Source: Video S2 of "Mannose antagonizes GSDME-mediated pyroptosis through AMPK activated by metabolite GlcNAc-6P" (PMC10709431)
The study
The authors ask whether the sugar mannose affects pyroptosis, a lytic form of cell death carried out by gasdermin proteins (here GSDME), in cancer cell lines, normal cell lines, mouse small intestinal organoids, mice and patients given chemotherapy.

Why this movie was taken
It is one of a pair of live recordings of mouse small intestinal organoids. This one was treated with cisplatin (20 µg/mL) plus mannose (20 mM); the companion, Video S1, had cisplatin alone. Genotype is not stated for the movie (probably wild type). Single panel: oblique transmitted light (grey) overlaid with propidium iodide (red, 5 µg/mL), a dye that enters cells with a damaged membrane and is used by the authors to indicate pyroptosis. Culture medium contained EGF, Noggin, R-spondin1 and Y-27632. Treatment was stated as 12 h; the printed clock runs from 0 to about 11 h 4 min, so distinct frames are roughly 2 min apart (estimated). Scale bar 20 µm.

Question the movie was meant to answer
How do the organoid's shape and propidium iodide signal behave over time under cisplatin with mannose, and where does any red signal appear?

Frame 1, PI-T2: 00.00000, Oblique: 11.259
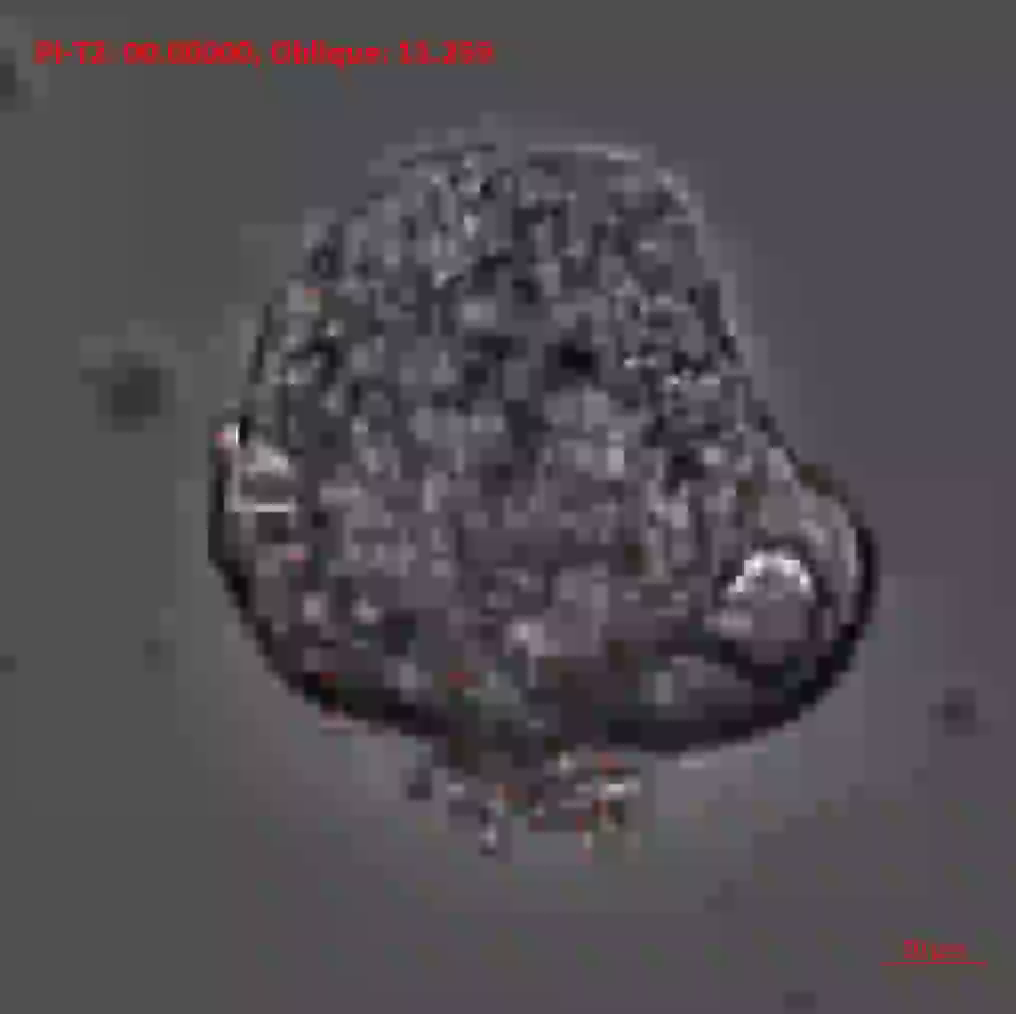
This is a mouse small intestinal organoid, a closed epithelium one cell thick that normally wraps around a lumen. EGF, Noggin and R-spondin1 sustain its stem cells, which divide in crypt-like buds beside Paneth cells, while differentiated cells are shed into the lumen. Y-27632 blocks ROCK, favouring survival of stressed cells and damping actomyosin contraction, so shape alone may under-report injury.

Cisplatin crosslinks DNA, hitting dividing cells hardest. In cells that express GSDME, caspase-3 activated by such damage can cut it, freeing a fragment that perforates the plasma membrane. Propidium iodide then enters and lights up on nucleic acids, though it marks any membrane rupture, including secondary necrosis. The experiment asks whether this happens when mannose is present.

At time zero the epithelium is still a coherent barrier: the organoid, roughly 125 µm across, keeps a smooth, continuous outer border, with a rounded lobe on one flank that is probably an early bud. A refractile, round body inside that lobe could be a small lumen, a vacuole or a shed cell. Propidium iodide is limited to sparse specks, mainly in a granular clump stuck to the outside of the organoid and near the adjacent margin, probably cells that died before recording. Most of the epithelium excludes the dye.

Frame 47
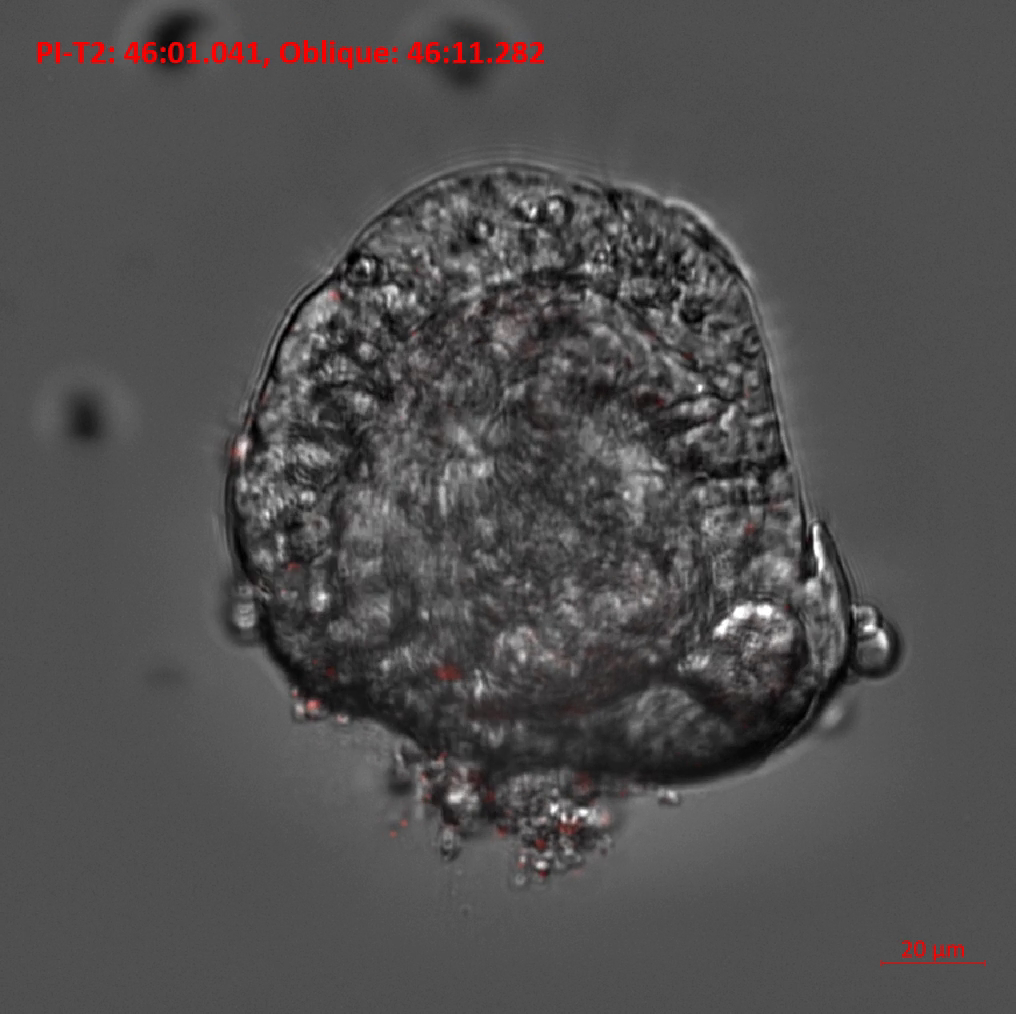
The epithelium is slowly reshaping while its membranes still largely hold. The corner where the main body meets the flank lobe shifts toward the lobe's tip, by roughly 10 µm or more, so the flank above it straightens, but the indentation stays and the lobe remains distinct. Cells there are probably rearranging or relaxing, which ROCK inhibition would favour; a slight tilt of the whole organoid may contribute.

The outer surface also shows early local disturbance: by 22 to 24 minutes a clear sphere about 10 µm wide has appeared on the lobe, and by 28 minutes it is two-lobed. Beside it a sliver of the margin lifts, and a smaller sphere appears on the opposite flank. These may be membrane blebs or extruded cells. Because they exclude propidium iodide, they are not evidence of pyroptosis.

Propidium iodide remains in scattered specks and the external debris, with no whole nuclei lighting up. The sharper image now resolves a thick cell layer around a dense lumen. The round body in the lobe persists with granular contents, so its identity stays open.

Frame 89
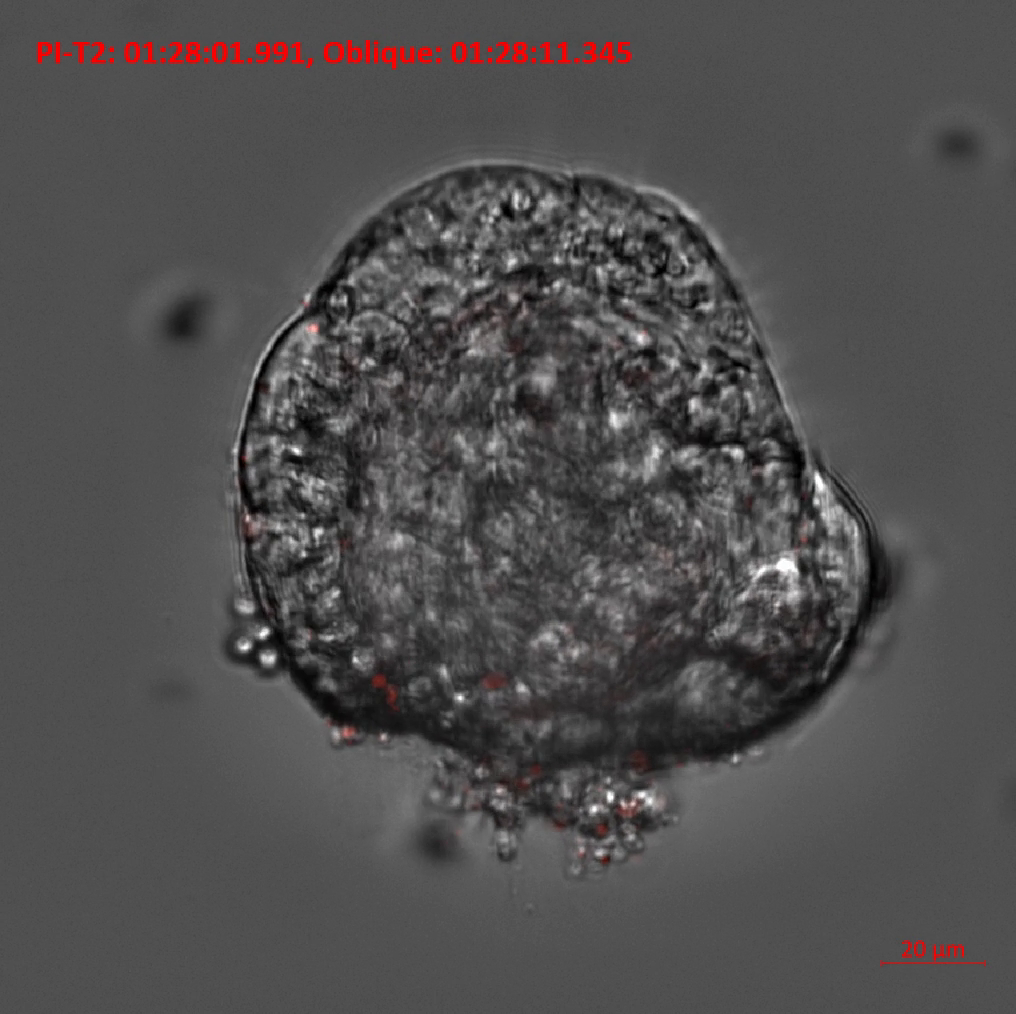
The epithelium keeps its barrier while single sites on its surface remodel. On the flank lobe, the lifted sliver has gradually widened into a smooth, clear cap about 10 µm thick, rejoining the outline as a shoulder that keeps the lobe distinct. It is probably a swelling or spreading cell, or fluid lifting the basal surface. The cap itself excludes propidium iodide, but from about 0:56 a few stained specks lie along its inner edge, perhaps fragments of a dying cell beneath it.

The lobe's clear sphere persists to about 1:00 and becomes a dark blur by 1:04, so it probably left the focal plane; rupture cannot be inferred. On the opposite flank, the small sphere has become a cluster of several dye-negative ones, consistent with continued blebbing or release of cell fragments.

By about 1:16 to 1:20 a small pair of propidium iodide spots appears just inside the margin near the debris, perhaps one dying cell or fragmented nucleus. Organoid size is nearly unchanged, and widespread membrane rupture is absent at this early stage.

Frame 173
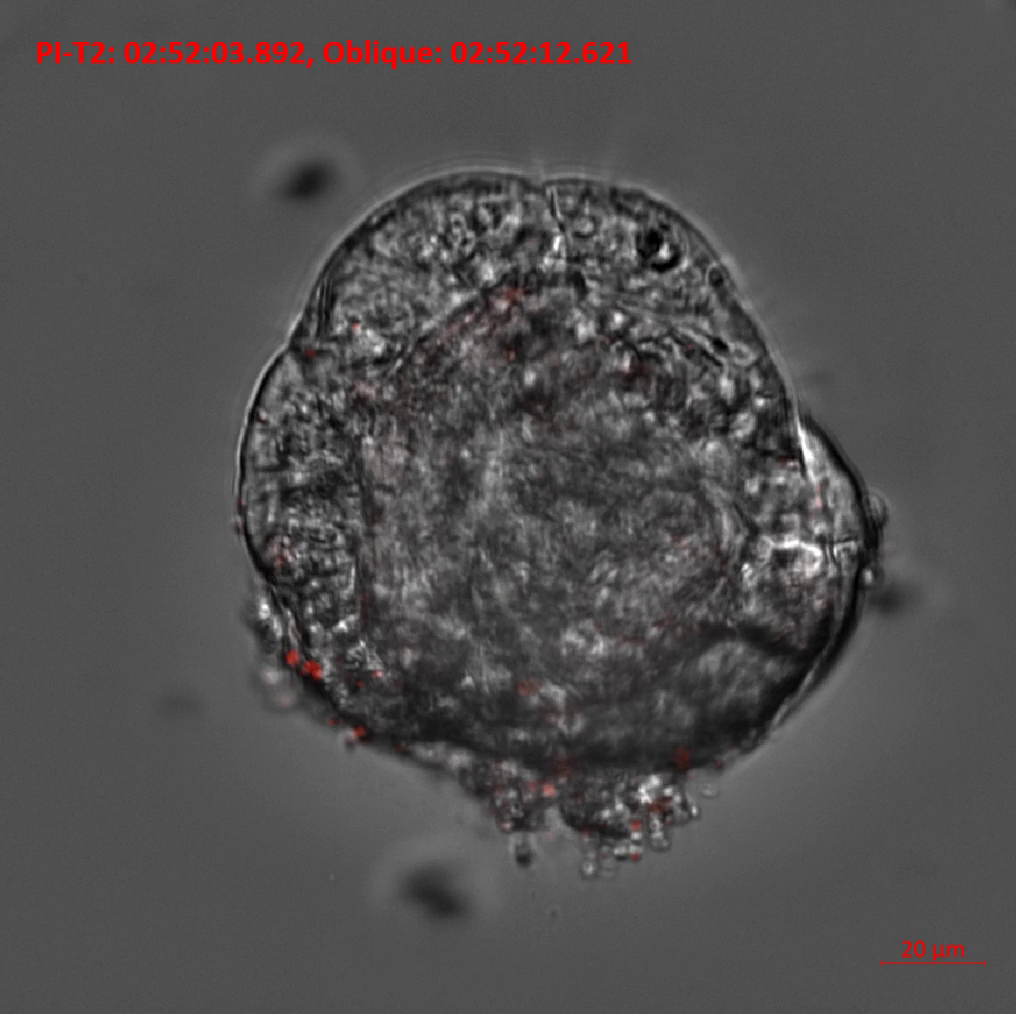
The epithelium is folding while still holding together as a barrier. Two shallow notches in its outer surface, one at the end opposite the debris and one on the flank opposite the lobe, have sharpened by about 2:24, so the thick wall now bulges in rounded segments. From the first notch, a cell boundary or fold runs inward toward the lumen. This may be early bud formation, but uneven swelling or local cell loss could also produce it. Overall size is unchanged, arguing against lumen collapse.

Propidium iodide now marks a new focus at the margin beside the sphere cluster: one bright spot by 2:04, then a close pair by 2:28. This suggests one or two cells or fragments with ruptured membranes, probably being shed, and the rupture has not spread to neighbours. The earlier internal pair had disappeared by about 1:40, so it does not establish lasting death within the epithelium.

The lobe's clear cap persists, with the same stained specks along its inner edge and a small dye-negative bleb or fragment outside it. Most cells still exclude the dye.

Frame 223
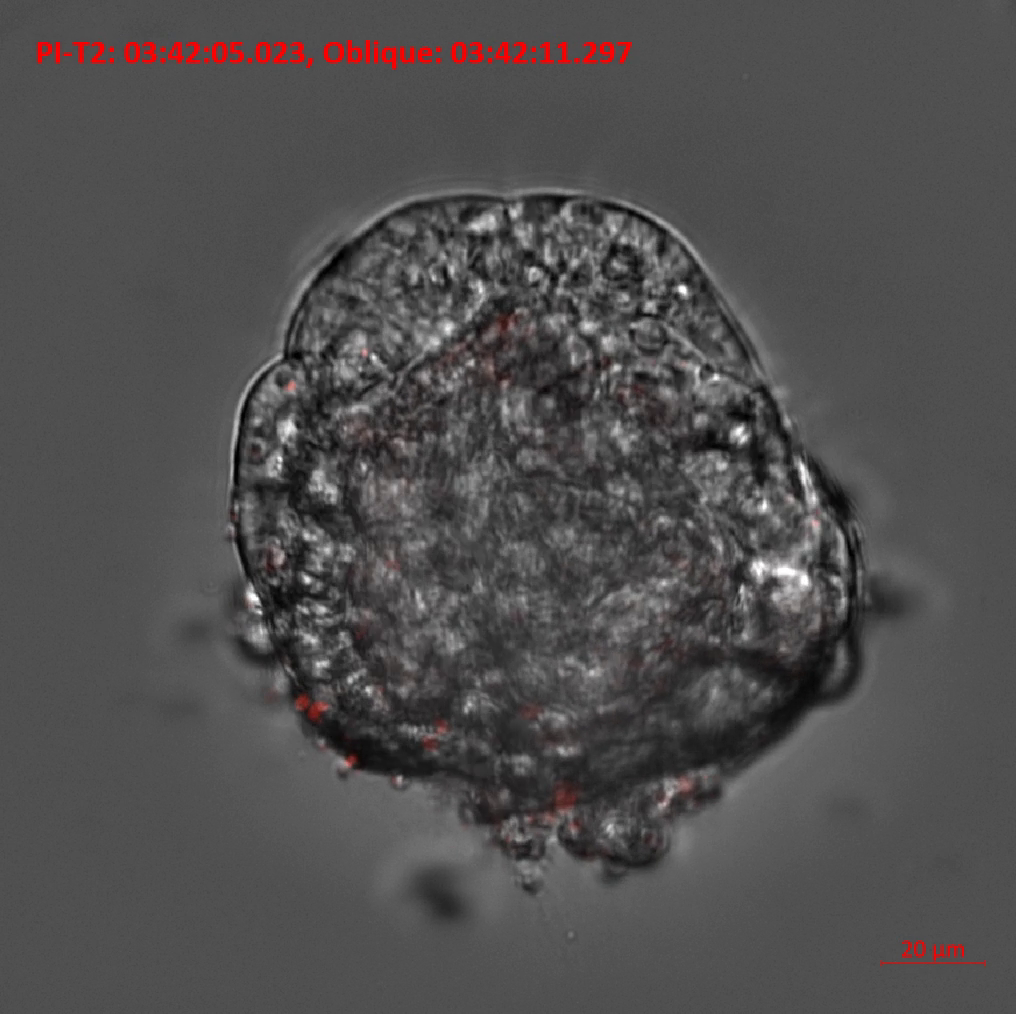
The epithelium keeps deforming one patch at a time, with membrane rupture still confined to a few sites. On the flank lobe, the clear cap held until about 3:24, then thinned within roughly 10 to 20 minutes as rounded, dye-negative protrusions appeared lower on the lobe's margin. The cap may have retracted or drained and broken into blebs. A cell bursting there would probably have left a stained nucleus; only the old specks along the cap's inner edge are seen.

The notch opposite the lobe has deepened, setting off a bulging segment, while the end notch has become shallower and its inward line has faded, which weakens the case for a bud forming there. In the wall beside the lobe, rounded refractile bodies appear from about 3:16, perhaps apoptotic fragments or vacuoles.

Propidium iodide still marks the marginal pair. A second, fainter pair shows farther along the lower wall, near its inner edge, from about 3:36 to 3:44, perhaps another dying cell moving through focus. A focus where the debris meets the epithelium has strengthened since about 3:16, and a weak haze persists along the inner edge of the wall, possibly from shed luminal material. Organoid size is essentially unchanged.

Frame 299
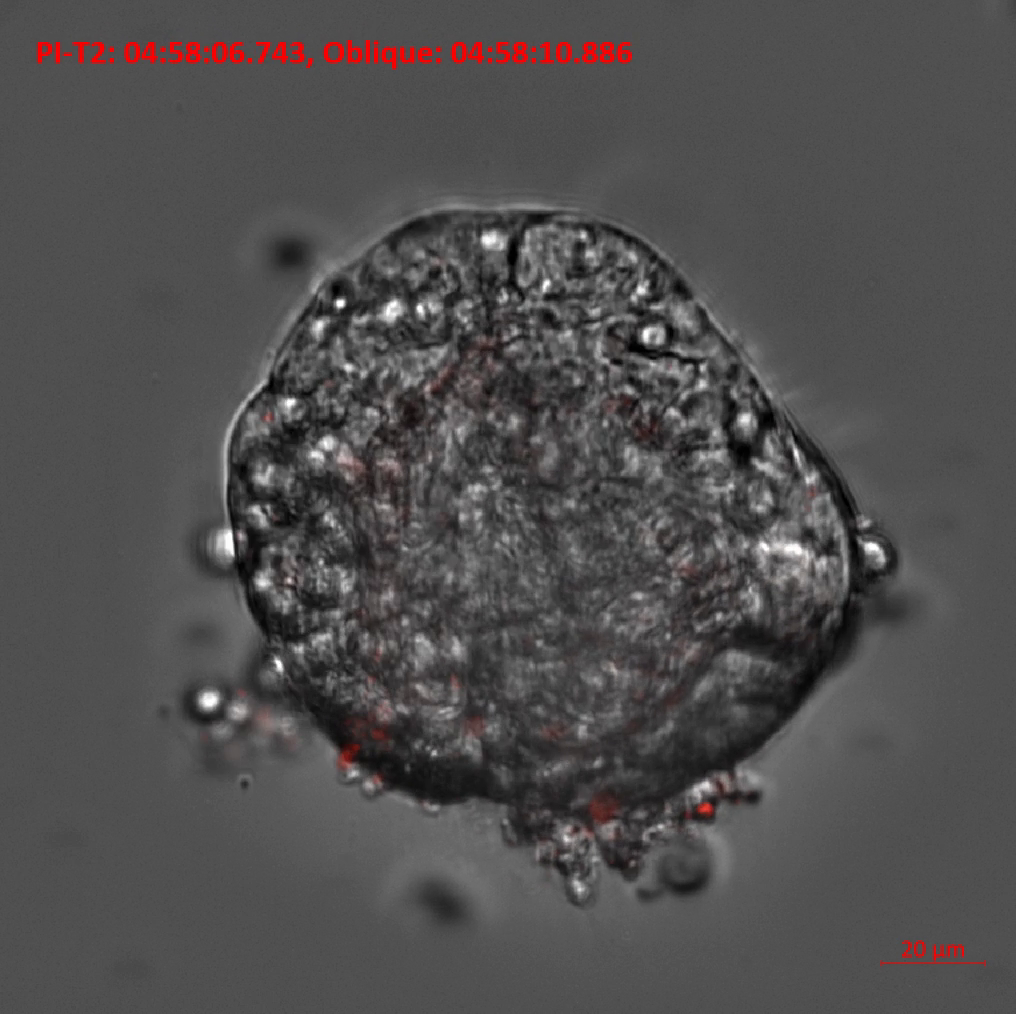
The epithelium is losing its compact texture and shedding material, but most of its cells still exclude propidium iodide. Through the wall, bright rounded bodies accumulate gradually, most clearly after about 4:20. These are probably apoptotic fragments, vacuoles or rounding cells. At the end opposite the debris, the inward line that had faded returns as a sharp cleft about 14 µm deep by 4:58, so its fading was not permanent. With refractile bodies around it, and a second crevice beside a bright sphere within the wall, this looks more like neighbouring cells loosening or folding than bud growth.

The bulging segments flatten and the end draws in by only a few micrometres. Dye-negative spheres persist on the lobe from about 3:56, and another group leaves the opposite margin by about 4:30 with only faint dye among it.

Propidium iodide stays strongest at the damaged margin and in the debris, where one spot brightens, but new sites now open inside the lower wall. A short streak appears at about 4:12, some 25 µm from the marginal pair, and lasts through 4:50 before weakening. Beneath that pair, small streaks gather into a loose stained patch from about 4:20. This fits scattered, piecemeal death rather than one spreading rupture, although early apoptosis would also exclude the dye.

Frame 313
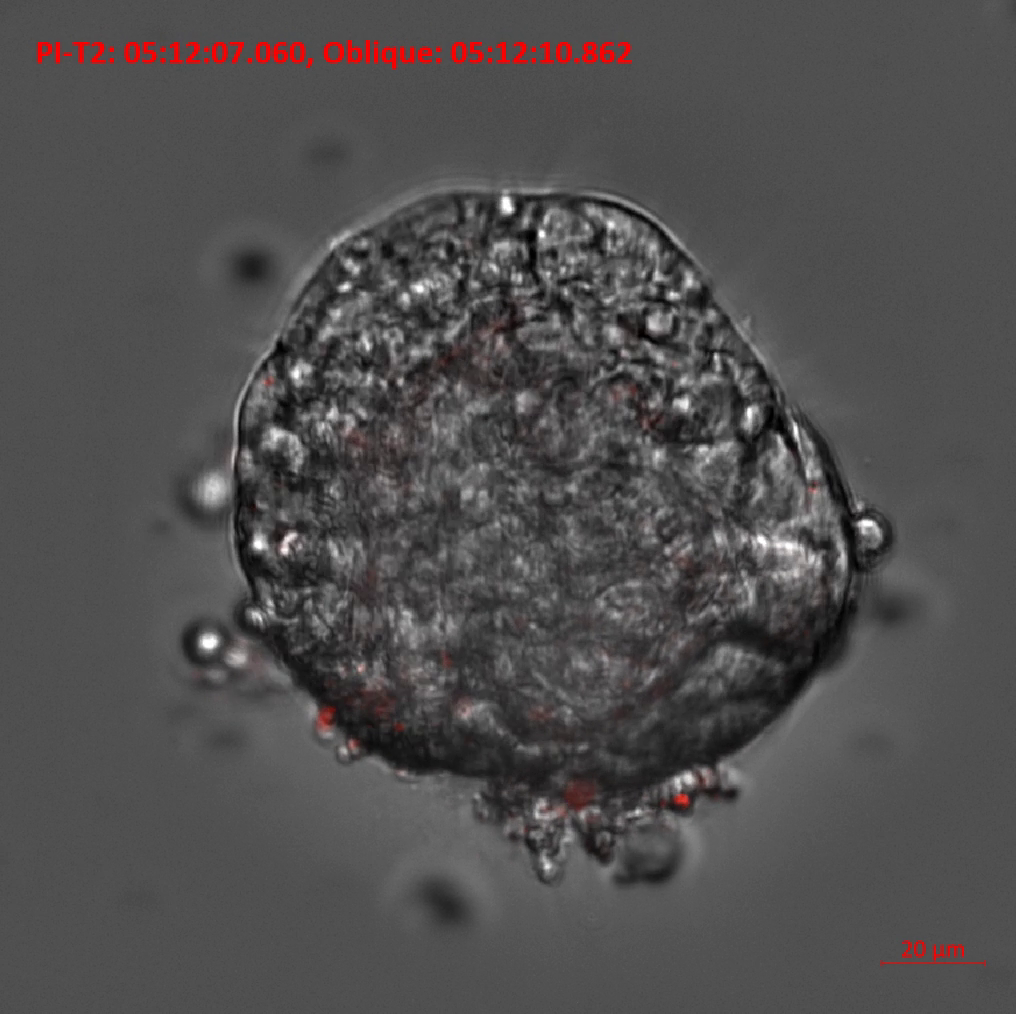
The epithelium keeps its barrier and size while cells inside its wall continue to rearrange. The whole organoid turns a few degrees, carrying attached debris and dying cells with it, probably because its surrounding support gives slightly. This brings somewhat different depths into focus, so small changes in wall texture need caution.

The cleft opposite the debris narrows but remains, while a refractile body beside it reaches the outer margin by about 5:04. This could be a fragment moving basally, or a different part of the fold coming into view. The crevice beside the sphere becomes less distinct, which weakens my earlier case for progressive loosening there.

Along the wall opposite the lobe, a rounded granular body about 8 µm across becomes clearer from about 5:08. Below it, a compact refractile body carries faint propidium iodide, possibly an apoptotic fragment losing membrane integrity. Its weak signal was already present at 4:58, so this is not clearly a new rupture. The debris foci persist, and the stained patch beneath the damaged margin stays about as extensive as at 4:58.

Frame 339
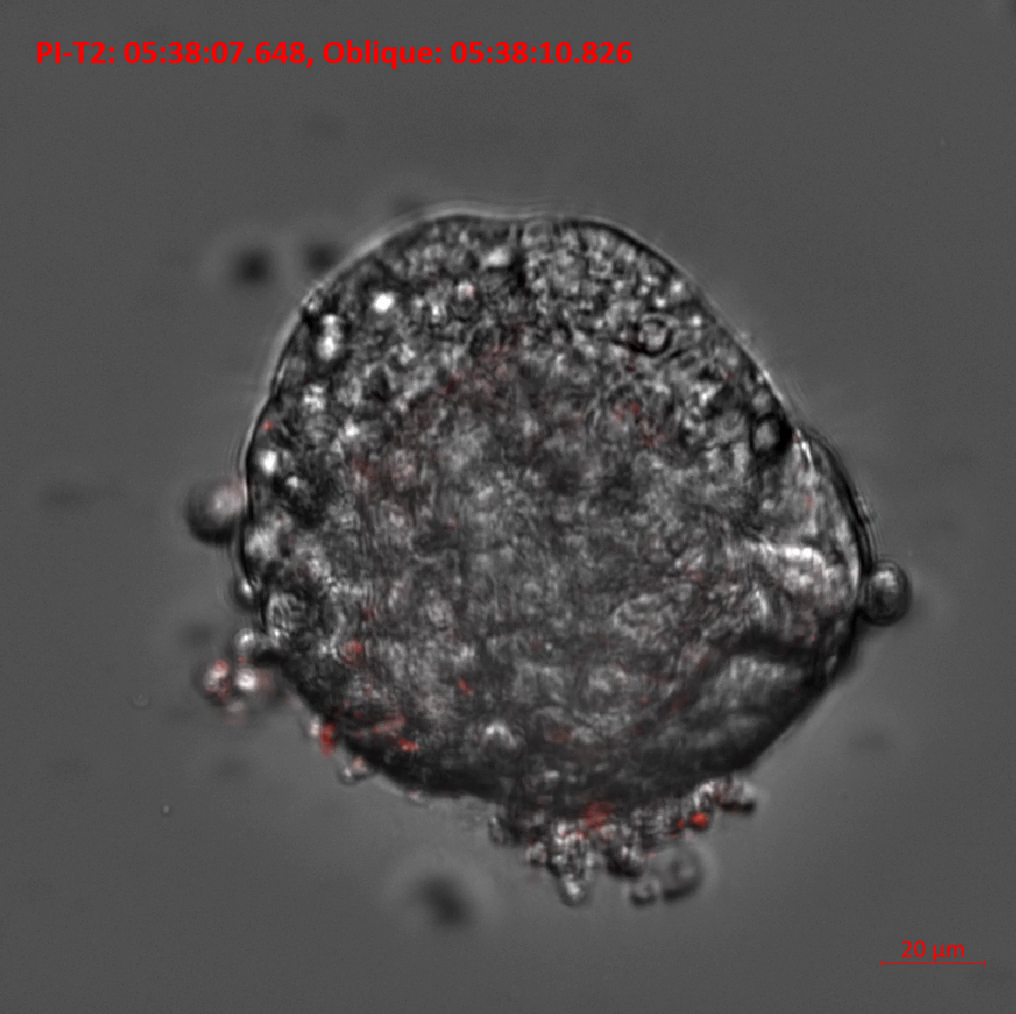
Shed material is now becoming permeable while the epithelium itself mostly keeps its membranes intact. The group of spheres released beside the damaged margin, earlier almost free of dye, carries clear propidium iodide by 5:38. Apoptotic fragments left outside a tissue without phagocytes probably rupture secondarily like this, though GSDME pores would look the same.

Nearby, a small propidium iodide focus appears at about 5:20 near the inner edge of the wall and persists, too small for a whole nucleus and so perhaps a fragment. Short streaks also strengthen just inside the damaged margin, so injury there is growing slightly. By contrast, the compact body I suspected of losing integrity fades by about 5:20, which weakens that reading.

More bright, compact, dye-negative bodies stand out in the wall, consistent with apoptotic condensation or vacuoles. At the cleft, the refractile body retreats from the margin as a shallow dip forms, so it was not extruded. The lobe's attached, dye-negative sphere appears larger, about 8 to 10 µm, perhaps a growing bleb, although focus may contribute. The organoid shifts a few micrometres without shrinking.

